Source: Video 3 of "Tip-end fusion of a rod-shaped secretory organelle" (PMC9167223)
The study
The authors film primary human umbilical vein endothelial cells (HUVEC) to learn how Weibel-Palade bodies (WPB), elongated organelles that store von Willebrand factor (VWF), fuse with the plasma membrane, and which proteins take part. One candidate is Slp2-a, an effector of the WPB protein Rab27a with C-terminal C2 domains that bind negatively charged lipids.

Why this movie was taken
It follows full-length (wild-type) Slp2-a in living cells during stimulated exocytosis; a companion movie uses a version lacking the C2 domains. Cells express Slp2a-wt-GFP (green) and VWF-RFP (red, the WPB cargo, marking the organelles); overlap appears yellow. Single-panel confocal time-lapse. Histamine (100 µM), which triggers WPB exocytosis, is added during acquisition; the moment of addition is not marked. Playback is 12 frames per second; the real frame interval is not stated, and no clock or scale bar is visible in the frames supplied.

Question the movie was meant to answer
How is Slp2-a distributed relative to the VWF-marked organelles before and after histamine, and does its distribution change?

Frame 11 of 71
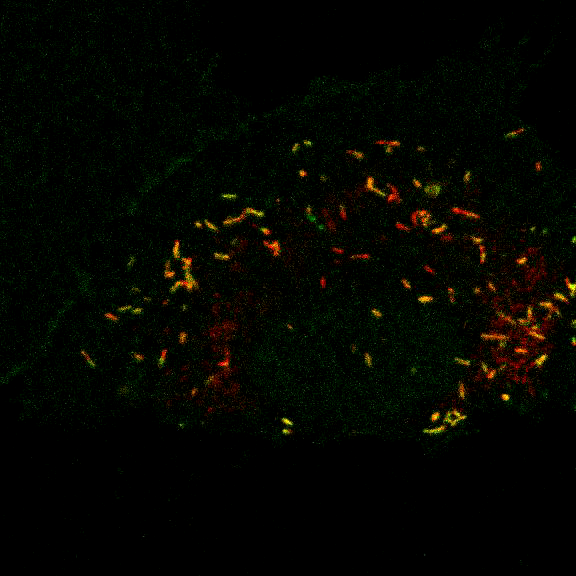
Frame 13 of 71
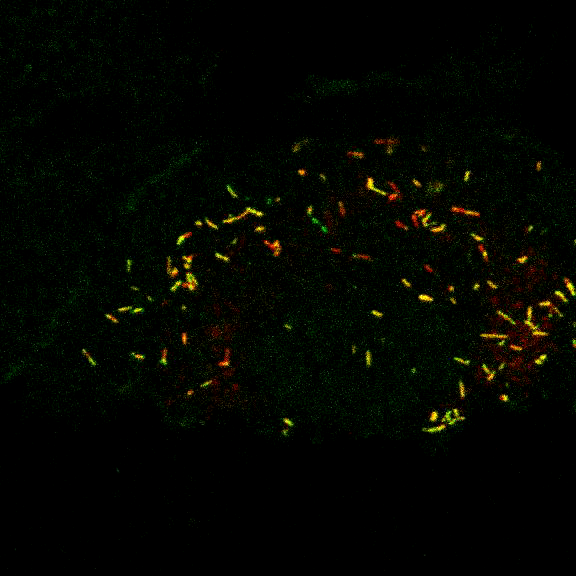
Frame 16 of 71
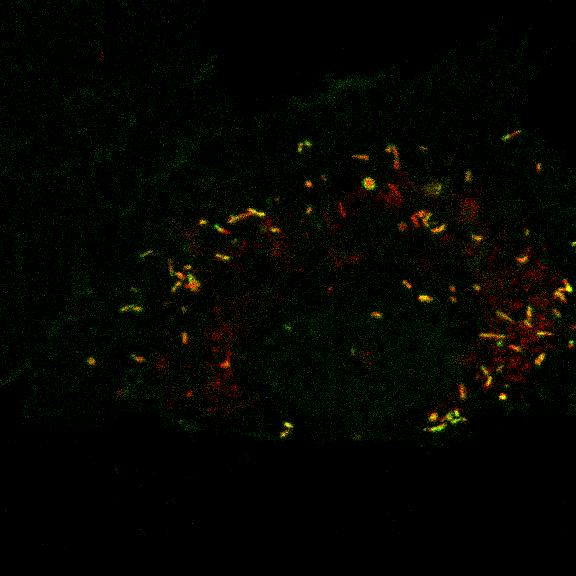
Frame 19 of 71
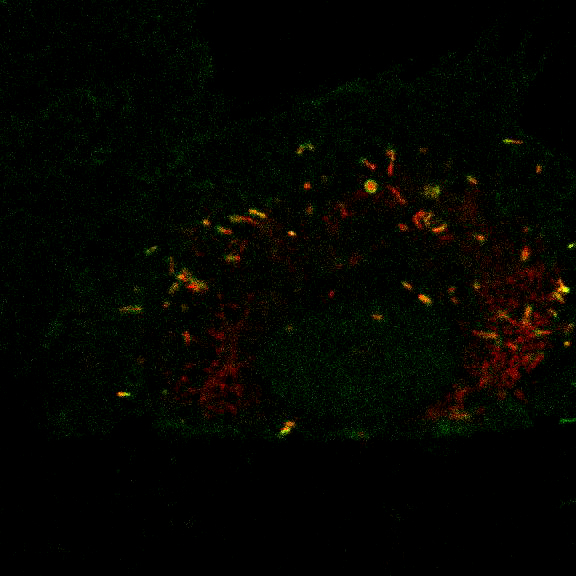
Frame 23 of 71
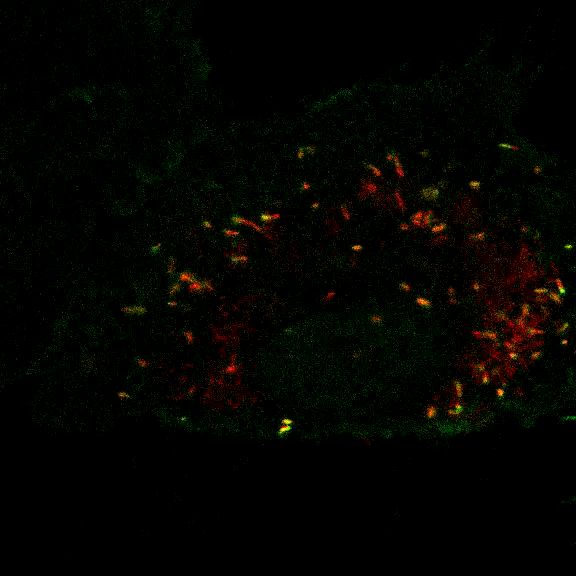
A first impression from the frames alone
The two proteins seem to leave fusing organelles in different orders. Seen: the sphere keeps a Slp2-a rim around a VWF core for about six frames, loses the rim between frames 20 and 21, and leaves a VWF patch. A small rod at the nucleus's right edge does the opposite: by frame 15 it is a round, bright Slp2-a spot with little VWF, and it is gone at frame 16. The left-flank organelle also looks Slp2-a-dominated at frame 15 but is fainter and mixed at frame 16. Inference: there may be two release modes, one with cargo held inside a persistent coated shell and one with rapid cargo loss while the coat briefly remains. Differences in pore size, cargo packing or surface trapping of VWF could produce this.

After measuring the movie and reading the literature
Claimed reversed release order is not supported
In one cell, none of three organelles that rounded up had lost cargo by the first image in which it was round, so the claim that one drops its cargo before its protein coat is not supported; only one of the three clearly loses coat before cargo.

What could not be tested comes first. The movie has no pore, pH or membrane marker and no stated frame interval, so the order of events inside one interval, and their cause, stay open. The claim was that the coat protein Slp2-a and the cargo VWF leave fusing Weibel-Palade bodies in opposite orders.

The sphere is real. A rod at frame 13 is a disc at 14, with VWF central and Slp2-a in a rim. The file repeats images, so its six frames are about four acquisitions. At the next one, Slp2-a drops to 0.37 and VWF to 0.67 of their previous values, while unfused neighbours hardly change. Coat-first loss is firm here: 1 organelle of 3.

The opposite case is not supported. The right organelle becomes a round green spot, but its VWF had not fallen: 7.8k before, 8.1k after. It was already Slp2-a-rich as a rod. A small central disc did turn greener on rounding, though VWF there rose too. Then Slp2-a falls to 0.21 and VWF to 0.65. The remaining VWF is only between the 95th and 99th percentile of empty apertures, so this second coat-first case is suggestive.

The left organelle does not show one order. Slp2-a fell first, at the edge of neighbour scatter; VWF then fell slightly more over two steps, and by frame 19, a focus shift, both had reached about 0.15.

So in 3 of 3 organelles cargo was still present at the first round image, which removes the evidence for rapid cargo loss from a lasting coat. It does not prove a universal order. Whole-cell colour swings almost two-fold with focus, which makes raw green or red a poor guide.

Other movies do not settle it. In Video 5 one wild-type organelle rounds up and keeps both signals to the last frame. In Video 4, lacking the C2 domains, one sphere first loses about 16% of its VWF with Slp2-a steady, which goes against a coat-first rule, and then reads redder as it fades, with uncertain tracking.

The source's Fig 4 already shows Slp2-a with VWF on the round spot; Fig 3, from this experiment, covers tip localisation. The nearest opened paper, PMC4169479, describes spheroids that keep VWF and Rab27A. What remains new is small: one clear case of Slp2-a leaving faster than VWF. Fast simultaneous imaging with pore and membrane markers would decide.

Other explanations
1. Two modes with opposite order (first reader). For: the central-disc ratio of the right spot rose on rounding; left spot lost VWF slightly more at two late steps; Video 4's sphere lost some VWF first; a reversal within one interval is not excluded. Against: right-spot VWF was undiminished when round and then fell less than Slp2-a. About 10%.
2. Focus or out-of-plane change. For: large focus swings; the paper avoided systematic fusion counts because of out-of-focus events. Against: 33 surviving neighbours at the 14-to-16 step stayed near x0.95 (VWF) and x0.88 (Slp2-a), and rods became round. About 20% as the main cause of the apparent order differences; likely for the left spot at 19.
3. Optical size effect: a small organelle blurs its rim into a solid green disc. The smaller radius of the right and left spots fits. Complementary; explains why only the big sphere shows a ring.
4. Lingering-kiss versus full fusion. Both are published. Untestable here without a pore marker.

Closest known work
Nearest: PMC4169479 (opened in passages): fused rods collapse to swollen spheroids that can retain VWF and carry EGFP-Rab27A or CD63 on the membrane; one later loses content with complete dispersal of CD63. Same rounded, retained-coat stage; differs in marker. Left as new: only that Slp2-a, a Rab27a effector, stays on the rounded organelle and in 1 clear case of 3 drops faster than VWF; the first part is already in source Fig 4. 
PMC9167223 (source, opened): same constructs, round Slp2-a/VWF spot; no order found. PMC3214045 (opened in passages): VWF adheres at release sites and disperses slowly, fitting the sphere's lingering patch. PMC5558267 (opened in passages): collapse, pores open over a minute, variable release. PMC6166140 (opened in passages): differential cargo release, actin ring at a subset of fusions. PMC8794916 (opened in passages): Spire1 and MyoVc rings at fusion sites. PMC7442956 (opened in passages): PI(4,5)P2 enrichment at fusion sites. PMC4760305 (opened): no loss order in passages read. Bierings 2012 (Slp4-a/MyRIP) was not among search results and not read.

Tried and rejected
My first draft stated a single coat-first order for all organelles; withdrawn, since it is firm in only 1 of 3. The automatic rod-to-round census of Video 3 found these three plus false hits from saturation or defocus (frames 6, 9) and cluttered cases; used only as a pointer. In it the sphere's ratio normalised to the whole cell rose from 0.94 (13) to 1.44 (19) before falling, because the cell's own green/red was falling; this shows how weak colour normalisation is. Candidate (455,411), frame 21: rods reappearing after defocus. Candidate (491,285), frame 14: near background at 16 in both channels, not decisive. The left spot's step 19 to 21 (VWF x2.01) is near background and ignored. The Video 4 census was truncated and mixed with pre-existing red spots; only one hand-picked sphere is used, and its aperture changed between rod (18 px) and round (10 px), so its change at rounding is not interpreted.

